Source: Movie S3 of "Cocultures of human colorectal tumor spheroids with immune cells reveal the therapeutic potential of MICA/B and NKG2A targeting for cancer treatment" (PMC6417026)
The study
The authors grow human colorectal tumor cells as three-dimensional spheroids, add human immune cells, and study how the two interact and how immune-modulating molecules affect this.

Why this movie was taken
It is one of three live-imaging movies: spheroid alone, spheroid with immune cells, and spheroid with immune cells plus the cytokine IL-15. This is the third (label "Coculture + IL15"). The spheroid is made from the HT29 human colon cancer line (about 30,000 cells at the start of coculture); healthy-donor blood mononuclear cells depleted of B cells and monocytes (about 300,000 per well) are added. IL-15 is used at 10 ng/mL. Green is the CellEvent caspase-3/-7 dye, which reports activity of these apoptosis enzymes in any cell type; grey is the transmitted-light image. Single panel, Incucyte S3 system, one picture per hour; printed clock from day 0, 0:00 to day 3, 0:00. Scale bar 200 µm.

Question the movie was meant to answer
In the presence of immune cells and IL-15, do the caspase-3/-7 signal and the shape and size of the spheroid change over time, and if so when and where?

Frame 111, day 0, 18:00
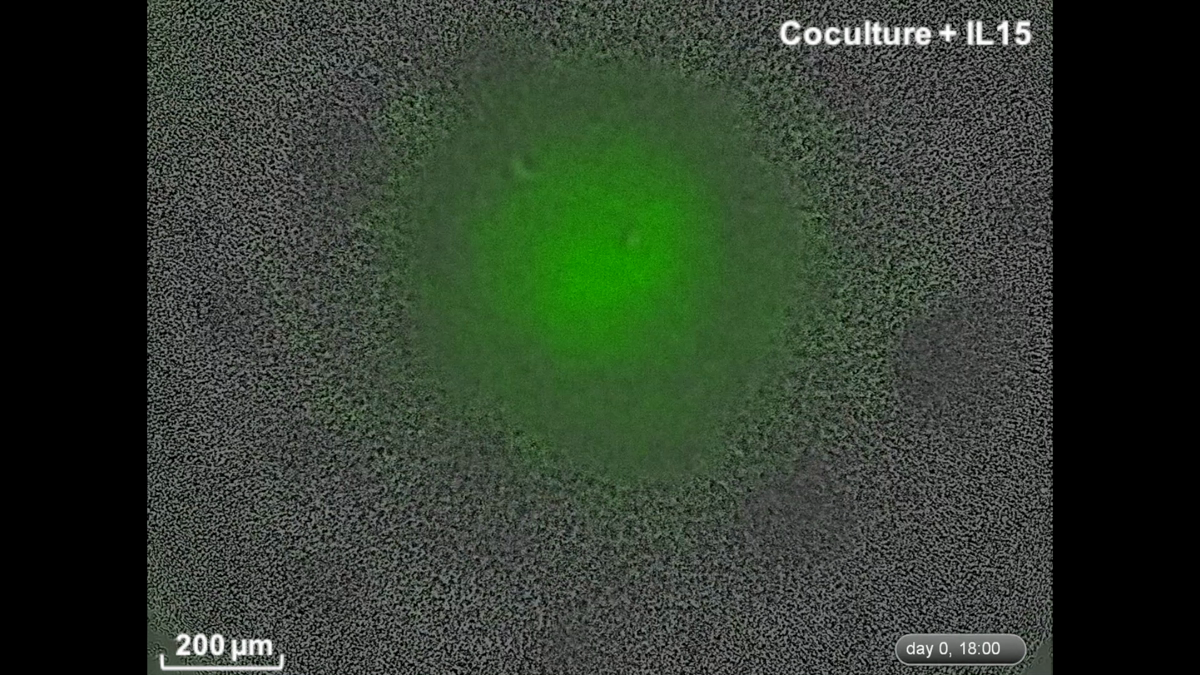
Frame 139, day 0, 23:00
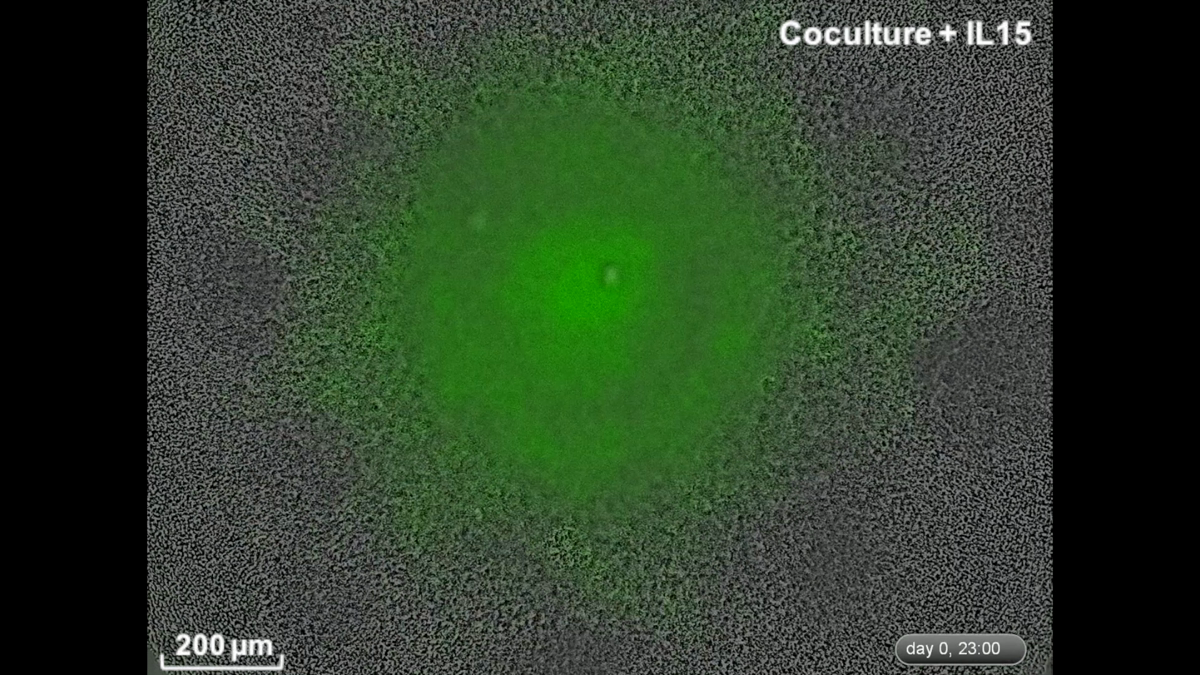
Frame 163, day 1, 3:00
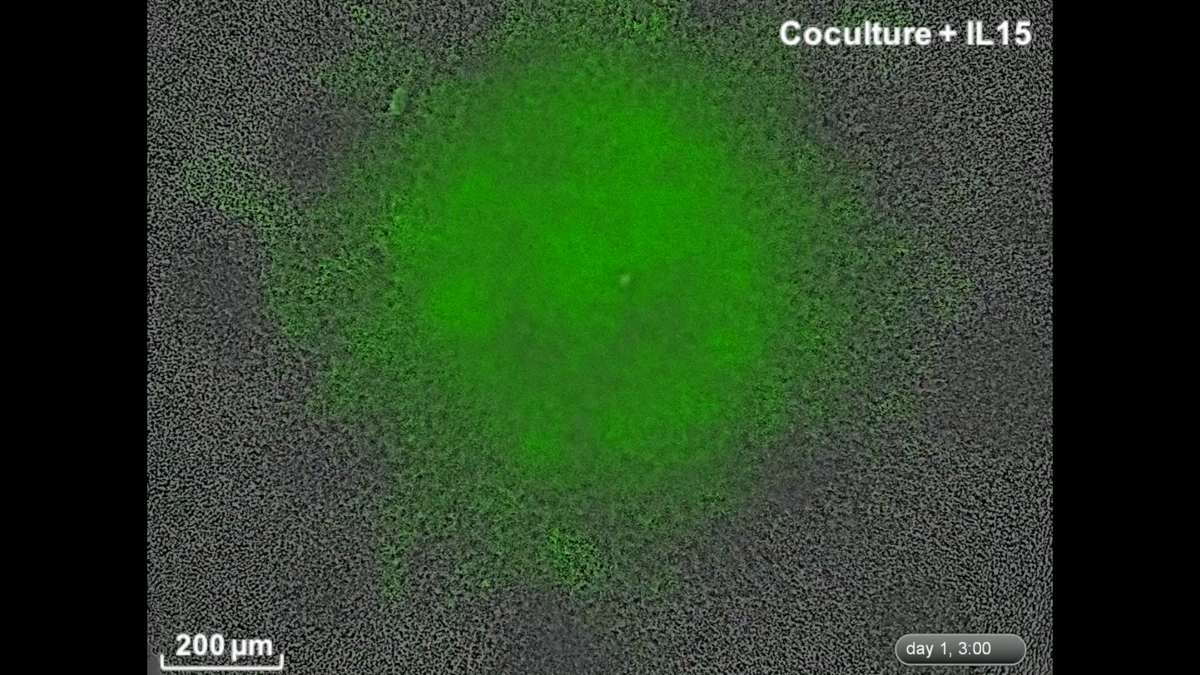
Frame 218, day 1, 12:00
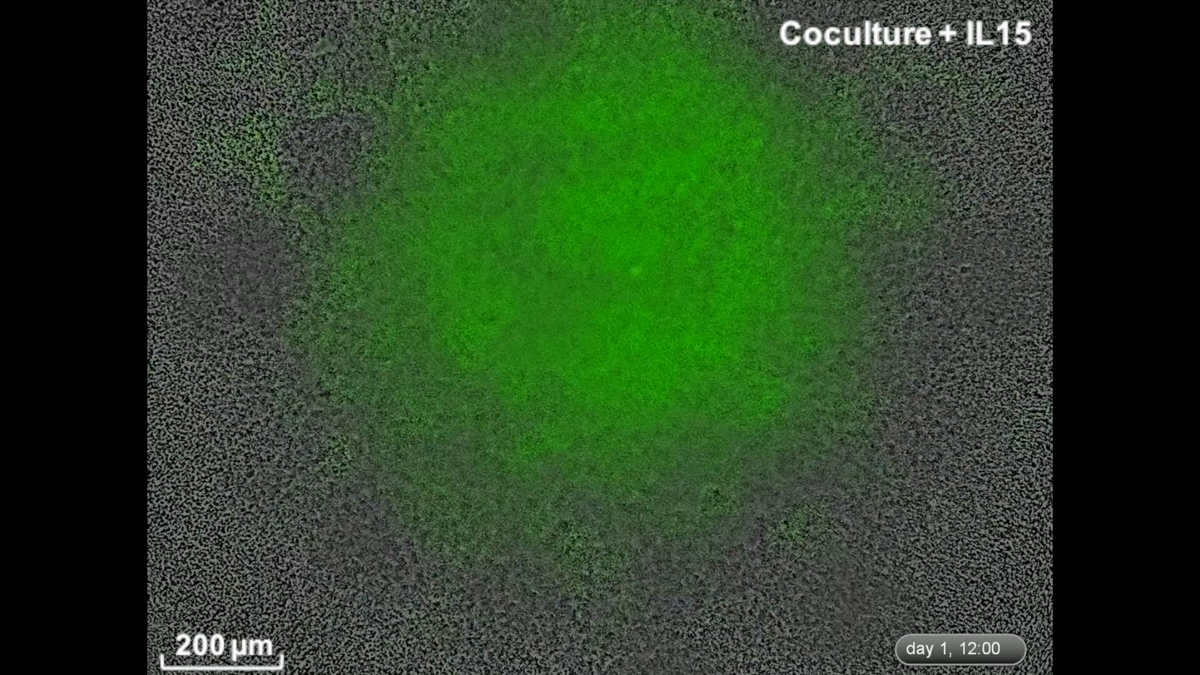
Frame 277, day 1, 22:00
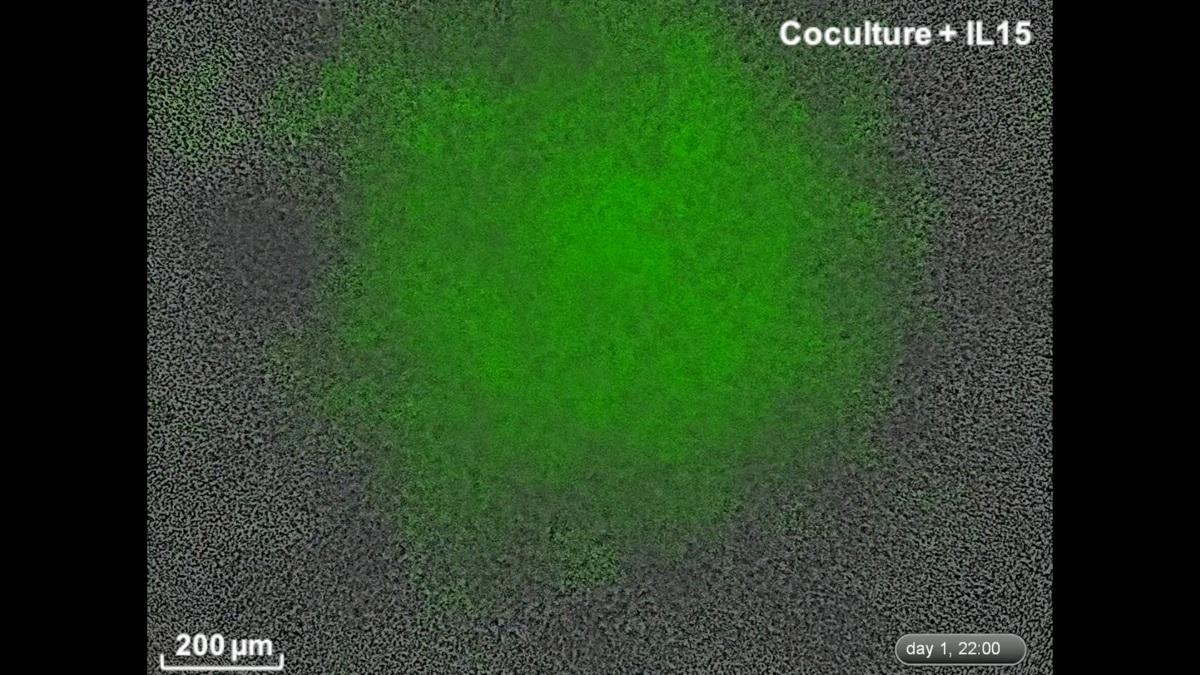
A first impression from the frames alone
IL-15-treated lymphocytes form discrete smooth clusters that stay almost caspase-free beside a strongly caspase-positive mass. Frames: smooth patches emerge in the carpet from about 14-15 h, persist or reform for two days and stay nearly signal-free, while positive cells lie in lobes between them. Earlier comparison with the coculture lacking IL-15 found no such discrete outlying patches. Known: activated T cells aggregate through LFA-1/ICAM-1 and IL-15 supports NK and CD8 T-cell survival. Inference: the clusters may be protected or proliferating niches and the dispersed cells the dying ones, so position in the carpet would predict fate. Cluster identity and viability are not shown.

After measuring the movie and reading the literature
Immune-cell clumps near dying tumour stay apoptosis-dark
In one IL-15-treated culture, smooth clumps appear from about 11 hours in the immune-cell layer around a tumour spheroid and show no visible apoptosis signal, but most of the loose layer is dark too, so the movie does not show that clumping protects cells.

Untested first: there is one IL-15 well, with no cell labels, viability dye or adhesion blockade. Who the cells are, whether they live and whether IL-15 causes the clumps cannot be decided here.

What is seen: from about 11-12 hours the immune-cell carpet around the spheroid forms rounded smooth patches, first right, then lower right, bottom and left. A texture-only detector finds 84 patch detections in 60 of 73 hourly images, linked into four patches; the left one lasts from 23 to 72 h. It finds none in the 73 images without IL-15. The patches are not empty: their texture is 9-15, against 1.2-1.5 in cell-free medium.

Seventy-nine of the 84 detections show no green above a level close to empty medium. Distance does not explain it all: 50-100 px from the mass, smooth areas read 2.1-2.5 and rough carpet 3.9-5.5 late in the movie, and at fixed radius smoother places are darker at all 10 hours sampled from 20 h, though not before. Smoothness does not hide green, since the smooth mass is bright.

The proposed meaning is weaker. If scattered cells were the dying ones, most scattered carpet should be green. Half or more of it near the mass, and most of it far away, is as dark as the patches. The green enters chiefly as a border advancing from the mass. The simplest account is clumps of lymphocytes without detectable caspase activity, beside tumour material that is dying and spreading; the paper's finding of apoptotic tumour cells fits.

I also tested whether clumps block the spread. Only one of three does so in appearance: the border retreats 45 px at the left clump, but at the right and bottom clumps it moves as at other angles. That idea is now unlikely.

The paper's passages and figures viewed do not mention the clumps; the supplement's pictures could not be displayed. Clumping of activated lymphocytes is well known. The nearest paper opened reports no change in caspase-3, viability or proliferation when T-cell clusters are blocked, against a survival niche. What remains new is only the setting and timing, in one well.

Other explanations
1. Protected or proliferating niche, dispersed cells dying (first reader). For: greener rough carpet at equal distance. Against: half or more of rough carpet is equally dark; in mouse CD8 T cells, blocking clustering changed neither caspase-3, viability nor proliferation. About 12%.

2. Optical or display effect. For: the overlay cuts off weak signal, so 'caspase-free' means below display level. Against: the equally smooth mass is strongly green. About 10%.

3. Clumps of cells dead past caspase activity, or dye-excluding. Against the first: no green precedes the right clump (1.5-2.4, 9-16 h). Not excluded. About 8%.

4. Surviving HT29 outgrowths. Against: no visible seed and none in S2. Not excluded without labels. About 6%.

5. Holes or thin carpet. Against: texture 9-15 versus 1.2-1.5. About 2%.

6. Well or donor difference and not IL-15: compatible with all the above and untestable with one well per condition.

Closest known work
Nearest, opened: PMC6143661: activated mouse CD8 T cells form LFA-1/ICAM-1 clusters in tumours and in vitro; blocking them did not change caspase-3, viability or proliferation. Same: clumping of activated lymphocytes. Differs: antigen activation, mouse, no spheroid.

PMC5225448 (passages): mouse NK cells in contact show more IL-2 signalling, CD25 and Ki-67; microwells, no tumour. PMC7669268 (passages): killer T cells swarm onto tumour masses, a different geometry. PMC12520373 (passages): live NK-spheroid assay, no lymphocyte clusters found. PMC8771540 (not opened): colon spheroids with T cells, caspase imaging.

Left as new: only the timing and position of caspase-dark clumps beside an IL-15-treated HT29 spheroid, in one well. Searches found no such report.

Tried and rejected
Obstacle idea: 1 of 3 clumps only; my earlier stress on the left clump was selective, so it is now downgraded. First blob counts included mottling inside the mass and the S2 halo and were dropped. The minimum-texture tracker drifted into the mass (left before 56 h, upper right before about 62 h, right after 30 h); those stretches are unused. The area mask of a check excluded green pixels, so it is circular for green. Texture-green correlation at 11-17 h is not above chance. Five of 84 patch detections were not dark. The lower-right patch is seen by eye from 14 h but passes the strict detector only from 21 h.

